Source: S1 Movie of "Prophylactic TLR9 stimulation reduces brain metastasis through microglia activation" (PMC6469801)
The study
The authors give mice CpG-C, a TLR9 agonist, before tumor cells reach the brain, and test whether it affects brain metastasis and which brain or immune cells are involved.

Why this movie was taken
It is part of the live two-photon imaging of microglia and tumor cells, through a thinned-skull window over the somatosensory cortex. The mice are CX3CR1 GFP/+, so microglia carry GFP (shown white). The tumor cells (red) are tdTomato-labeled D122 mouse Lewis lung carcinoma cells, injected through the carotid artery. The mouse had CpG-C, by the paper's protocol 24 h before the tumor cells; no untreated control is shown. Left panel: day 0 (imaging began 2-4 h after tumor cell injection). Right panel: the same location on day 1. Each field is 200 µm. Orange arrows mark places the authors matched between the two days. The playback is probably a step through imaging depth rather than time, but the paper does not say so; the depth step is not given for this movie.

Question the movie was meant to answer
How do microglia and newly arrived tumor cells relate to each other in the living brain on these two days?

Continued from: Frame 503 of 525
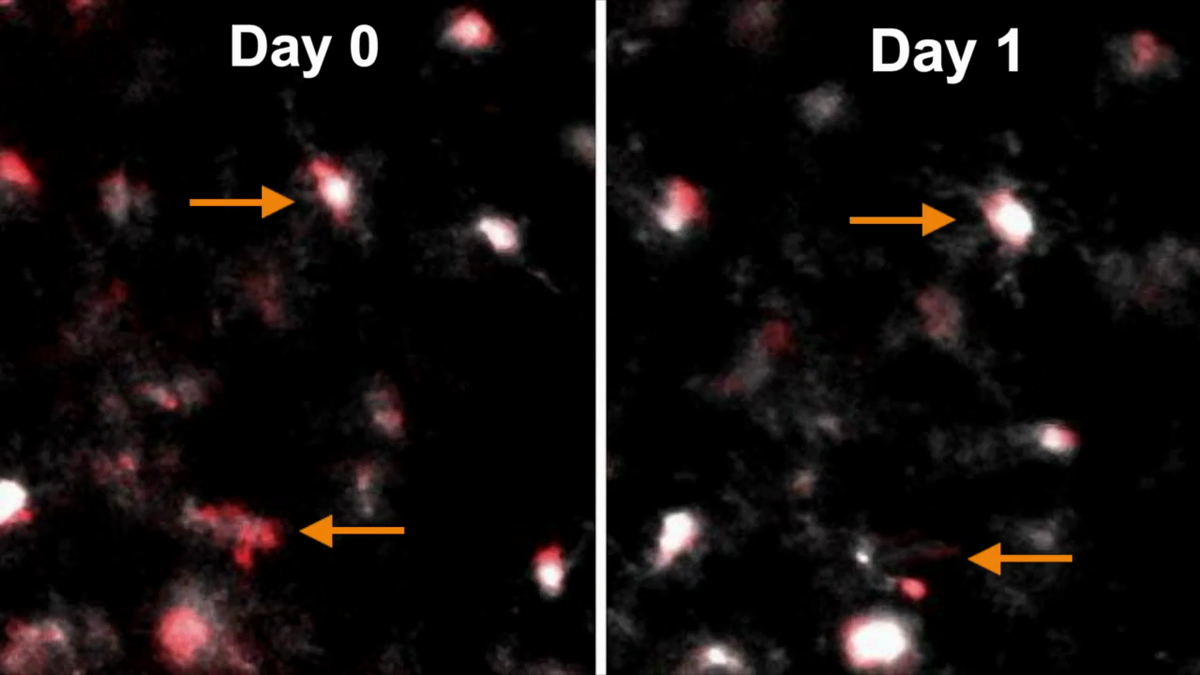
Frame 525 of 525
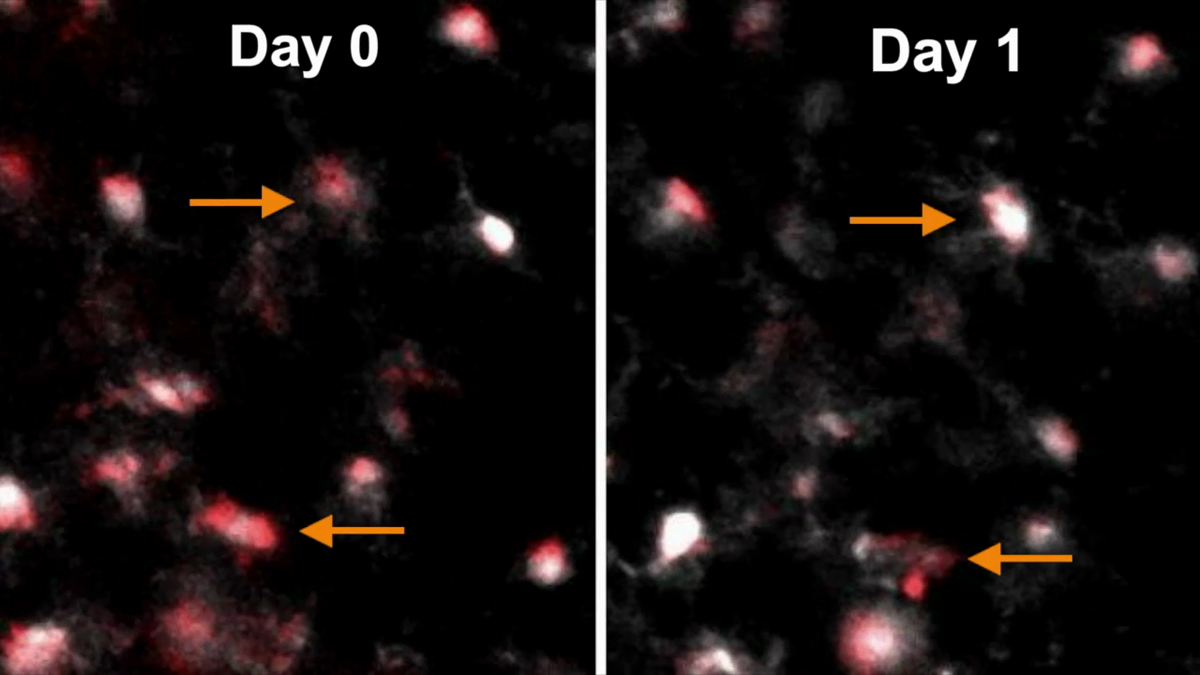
Tumor material persists on day 1 at the place where only a faint strand showed. As focus moves on, the strand broadens into a ragged tdTomato mass about 30 µm long, with GFP at one end, much like its day 0 counterpart at about the depth where that pair was marked. It is still dimmer, so partial clearance remains possible, but the movie ends before day 1 reaches the deepest day 0 level. On day 0 the mass itself becomes compact, with whitish overlap in its middle.

The other pairs fit the same lag. On day 1 the ramified microglia now shows tdTomato along its soma as it did on day 0 previously. Low in the field, the large GFP-bright cell that had been the best uptake candidate loses its saturated GFP and exposes a broad tdTomato body, just as its day 0 counterpart did several planes earlier. Tumor material is therefore still there on the far side of that cell, so its apparent disappearance on day 1 was not clearance.

Together, the planes best support microglia-like cells staying against tumor material for a day, perhaps partly wrapping it. They do not establish engulfment, tumor cell death or an effect of CpG-C.

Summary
Microglia patrol the brain with motile processes and can touch, wrap or engulf foreign cells; tumor cells arriving by the blood generally lodge first in microvessels. By day 0, with imaging begun 2–4 h after injection, most tdTomato tumor bodies (roughly 60–75% in the planes checked) already touched or nearly touched a GFP-bright, microglia-like cell, about five times more than random placement of the same cells would give. On day 1 most recognizable pairs held the same arrangement, including a tumor body with its tiny satellite (frame 131). The GFP cells ranged from ramified to compact and bright. Tumor material ranged from small bodies, probably partly fragments, to masses 25–35 µm long.

Within each day, the changes were best explained by focus stepping through fixed cells, so the movie offers two time points rather than a continuous record. The two stacks match well at first, but from about frame 245 day 1 falls progressively behind, by about six planes at the end, and the striking day 1 "losses" at frames 151, 361 and 503 all shrink or reverse once that lag is allowed for. Lasting contact is therefore well supported; partial wrapping is probable, while engulfment and clearance remain unproven.

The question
Partly answered. Microglia-like cells are closely associated with tumor material within hours of its arrival, and many pairs persist to day 1. Frame 131 shows this best; frames 401 and 525 show a ramified cell keeping tumor material at its soma. Association is not universal: a compact tumor body stands clear of strong GFP on both days (frames 131 and 245). GFP overlap around frames 131–245 and 401 is compatible with wrapping or uptake, but saturation and limited depth resolution prevent proof. Added through depth, matched tumor bodies show about half to three quarters of their day 0 tdTomato while GFP is equal or higher, which could mean partial loss, but also GFP hiding tdTomato, bleaching or different display scaling. The movie cannot show tumor cell death, confirm every GFP cell as microglia, or test CpG-C without an untreated control.

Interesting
1. Contacts keep their geometry for a day (frame 131), yet nearly every matched body shows less tdTomato on day 1, including those with little GFP. Slow nibbling by microglia, shrinkage of dying cells or an imaging difference could do this. I am confident of the persistence, moderately of the lower signal, and not of its cause. Image the same pairs hourly with fixed settings and a reference dye, label vessels, and repeat with and without microglial depletion.

2. One column of tumor material lies between two GFP-bright bodies in depth, one seen at frame 91 and a ramified one at frames 361–401, on both days. Two microglia may share one tumor cell, or one cell may wrap it from both sides. Confidence is fairly high for the layering and low for the explanation. Higher-resolution stacks with single-cell microglial labeling would tell.

3. One compact tumor body remains without strong GFP although a GFP cell lies nearby (frames 131 and 245), and GFP-free bodies near the top of the stack (frame 1) do not recur. They might be inside vessels, out of reach or still drifting, or the unmatched ones may lie just outside the other day's depth range. Confidence is low for the explanation. Vessel dye, phosphatidylserine labeling and nuclear tumor labels could separate these.

